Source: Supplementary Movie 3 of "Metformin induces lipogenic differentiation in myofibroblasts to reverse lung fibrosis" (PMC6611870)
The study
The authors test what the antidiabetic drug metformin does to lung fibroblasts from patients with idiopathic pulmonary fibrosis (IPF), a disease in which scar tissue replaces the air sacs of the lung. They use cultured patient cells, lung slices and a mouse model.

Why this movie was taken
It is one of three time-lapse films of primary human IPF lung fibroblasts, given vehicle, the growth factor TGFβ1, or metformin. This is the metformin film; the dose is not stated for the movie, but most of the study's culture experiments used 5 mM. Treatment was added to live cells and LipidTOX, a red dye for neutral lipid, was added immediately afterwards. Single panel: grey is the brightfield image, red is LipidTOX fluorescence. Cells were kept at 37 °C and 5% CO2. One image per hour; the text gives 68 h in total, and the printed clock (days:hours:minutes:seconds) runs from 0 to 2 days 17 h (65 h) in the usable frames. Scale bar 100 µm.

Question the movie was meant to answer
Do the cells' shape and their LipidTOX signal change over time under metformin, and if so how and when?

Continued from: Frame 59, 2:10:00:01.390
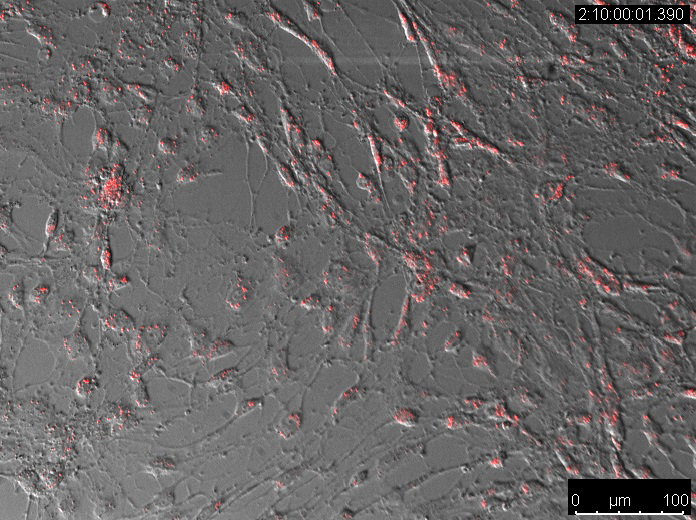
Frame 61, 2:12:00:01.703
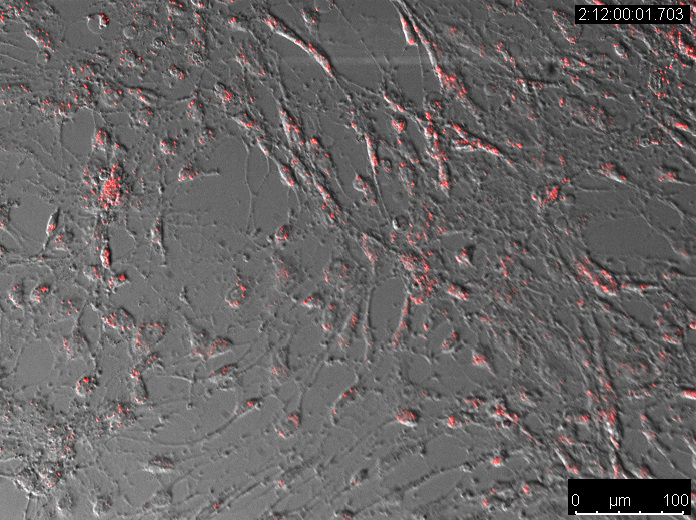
Most fibroblasts hold their contracted shape between 58 and 60 h, but a few more seem to be failing one at a time. The rounded, lipid-stained cell in the upper stream neither divides nor respreads. After about six hours as a ball it looks slightly more compact, which favours early death or loss of adhesion, though drug-induced mitotic arrest could also last this long. Below it, a smooth, refractile sphere roughly 14 µm across and almost free of LipidTOX stands out by 59 h where a granular patch lay at 58 h, and it keeps its size at 60 h. It could be a large membrane bleb swelling from a failing cell, a dying cell or a shed fragment. To the right of the clump, a thin, flat margin gathers into a ragged narrow spindle by 60 h, so contraction continues locally.

The smooth-rimmed gaps mostly persist, so spread lamellae are still not being rebuilt. LipidTOX puncta keep their perinuclear places with no clear overall rise. The lipid signal is therefore being retained, and neither mass detachment nor lipid breakdown is evident.

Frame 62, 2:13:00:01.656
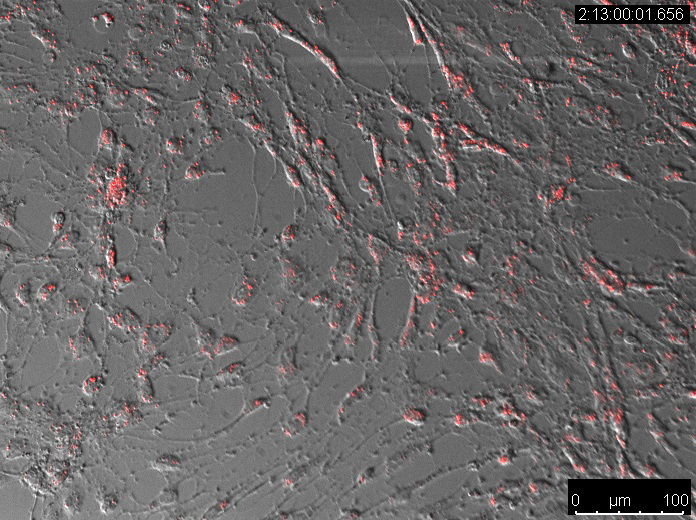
Most fibroblasts remain anchored and contracted at 61 h, but two cells beside the lipid-rich clump give way further within the hour. On its outer side, a spindle roughly 35 µm long draws its body into a ball about half that length, still tethered by a thin tail. Loss of adhesion or early death is likely so late in a failing culture, but mitotic rounding is possible: the 27 h teardrop began much like this and did divide. Its LipidTOX looks weaker, perhaps because the rounded cell has lifted out of focus. On the other side, the ragged spindle of 60 h shortens into a compact body, continuing its retraction.

The rounded cell in the upper stream is still neither dividing nor respreading. The refractile sphere below it keeps its outline but becomes brighter and uneven along one side, with lipid puncta now close against it, as a bleb or dying cell beginning to give way might look. Neighbours shift together with the stage, so this is not renewed crawling. Gaps stay open and LipidTOX puncta stay perinuclear, so lipid is retained without clear further gain.

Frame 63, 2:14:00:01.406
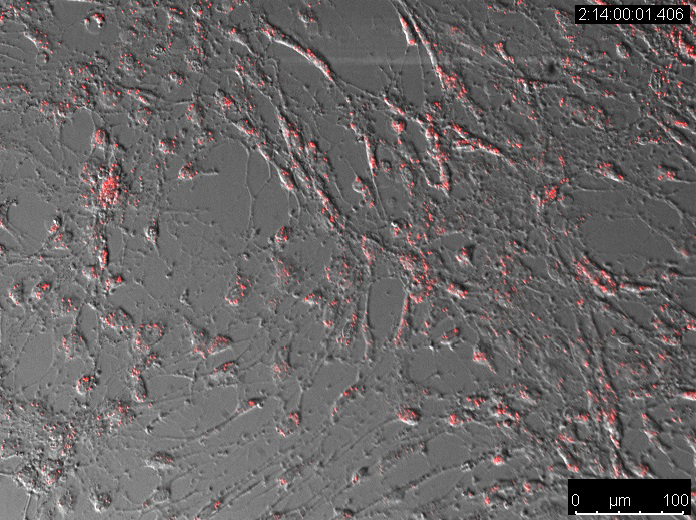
The fibroblasts are almost static between 61 and 62 h: they stay anchored and contracted, with no visible respreading, division or new detachment. Neighbours and gaps shift together by a few micrometres, which is stage drift, not crawling. Thin branched strands still cross the largest bare oval and the gap rims keep their shape, so remaining adhesions probably still hold, though the lamellae are not being rebuilt. The one abrupt change is below the rounded upper-stream cell, where the smooth refractile sphere collapses into a smaller, irregular body beside a few lipid puncta, as a ruptured bleb or shrinking dying cell would.

The cell that balled up on the outer side of the clump has not clearly split an hour later. Its LipidTOX is visible again, which supports focus as the cause of its earlier dimming; mitosis remains possible. The compact body on the clump's other side and the rounded upper-stream cell also hold their shapes. That cell has now been round for about eight hours, so ordinary mitosis is very unlikely, but early death and prolonged arrest cannot be told apart here.

LipidTOX puncta keep their places around nuclei, with only small focus-sized changes, so the stored lipid is retained.

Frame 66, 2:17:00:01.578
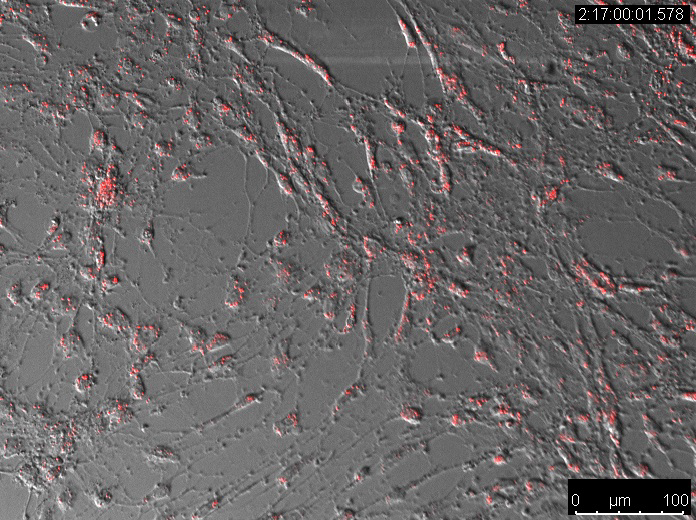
The fibroblasts finish the film anchored, contracted and almost motionless: between 62 and 65 h, cell bodies, gap rims and the branched strand across the largest bare oval keep their arrangement. Remaining adhesions therefore still hold, but lamellae are not rebuilt. Change is confined to single cells. Left of the small central oval, scattered LipidTOX puncta draw into a narrow, curved band, probably as a cell margin contracts and gathers its existing droplets. The compact body beside the clump stays shrunken and tethered, and the refractile body in the centre stays small and collapsed, consistent with a dying cell or fragment. The ball on the clump's outer side has not visibly divided after about four hours, making ordinary mitosis less likely.

Perinuclear LipidTOX persists, with only a few per cent of further rise. Overall, LipidTOX first rose diffusely to 12-16 h and faded to a low at 38 h; from about 39 h contraction and punctate lipid appeared together. Vehicle- and TGFβ1-treated cells of the same study stay spread to 65 h and do not regain signal, so the late change goes with metformin in these single fields. Stress-related lipid storage and lipogenic reprogramming both remain possible.

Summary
IPF fibroblasts crawl by extending lamellae and pull on adhesions through actomyosin, while neutral lipid can collect in droplets near the nucleus. At 0 h they are long, aligned and weakly stained. LipidTOX more than doubles within the first hour, probably mostly dye entry, then rises again from 3 h to a diffuse, culture-wide plateau at 12–16 h, about 2.5 times the 1 h level. Cells stay spread and change neighbours, crawling at roughly 10–20 µm per hour; divisions occur at about 3–7 h and 28 h, with probable ones at 10 h and 15–16 h. From 16 h LipidTOX fades everywhere, to about a sixth of the plateau at 38 h, and from about 30 h crawling dies down.

From about 39 h lamellae withdraw and cell bodies thicken. By 51 h smooth-rimmed gaps separate the cells, and LipidTOX returns as perinuclear puncta. A sparse corner turns granular from about 42 h, and a few cells then round without dividing, probably failing. By 65 h most cells remain attached but contracted and nearly motionless, with beaded strands and retained puncta.

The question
The movie answers the descriptive question clearly for shape and partly for lipid. Shape changes late: cells are spread at 0, 12, 23 and 36 h, contract from about 39 h, and are narrow and gap-separated at 51 and 65 h. LipidTOX has two phases: a diffuse rise and fall (peak 12–16 h, low at 38 h), then a regain as puncta, to about four fifths of the first peak at 65 h. Vehicle-treated cells show an earlier diffuse rise (2–5 h), fade almost to nothing and never regain signal; TGFβ1-treated cells, already hazy and bright at the start, also only fade. Both stay spread throughout. Contraction and late puncta therefore go with metformin, supporting droplet accumulation, though each treatment is one field and starting brightness differs. The general fade probably reflects bleaching or dye loss. Thickening, sharper detail and concentration of dye into puncta prevent treating brightness as lipid amount. In other work, 96 h of 5 mM metformin gave IPF fibroblasts LipidTOX-positive droplets (PMC11209726), but without lineage markers this film does not establish lipofibroblast conversion.

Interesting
1. Crawling fades from about 30 h, before the cells contract and puncta appear together near 39 h. Energy stress could cause all three, or lipogenic reprogramming could accompany lost contractile identity. I am confident of the order, not the link. Quantify cell speed, area and three-dimensional droplet volume per cell, with AMPK or PPARγ inhibition, and ATP and oxygen-consumption measurements.

2. LipidTOX shifts from perinuclear clouds to puncta, whose number rises about tenfold from 36 to 51 h. Droplets could be forming or enlarging, or lipid could be entering lysosomes. I am confident of the late puncta, less so of their amount, because the dye also fades. Confocal imaging with perilipin-2 and LAMP1, fresh dye at each time and labelled fatty-acid tracing would separate these.

3. Late strands become beaded and one corner turns granular while most cells stay attached. Retraction fibres may be breaking up or shedding vesicles, signalling early failure. The beading is clear; its cause is uncertain. Test with a membrane dye, actin and paxillin reporters, annexin V and a viability dye, then washout or fresh medium to see whether cells respread.

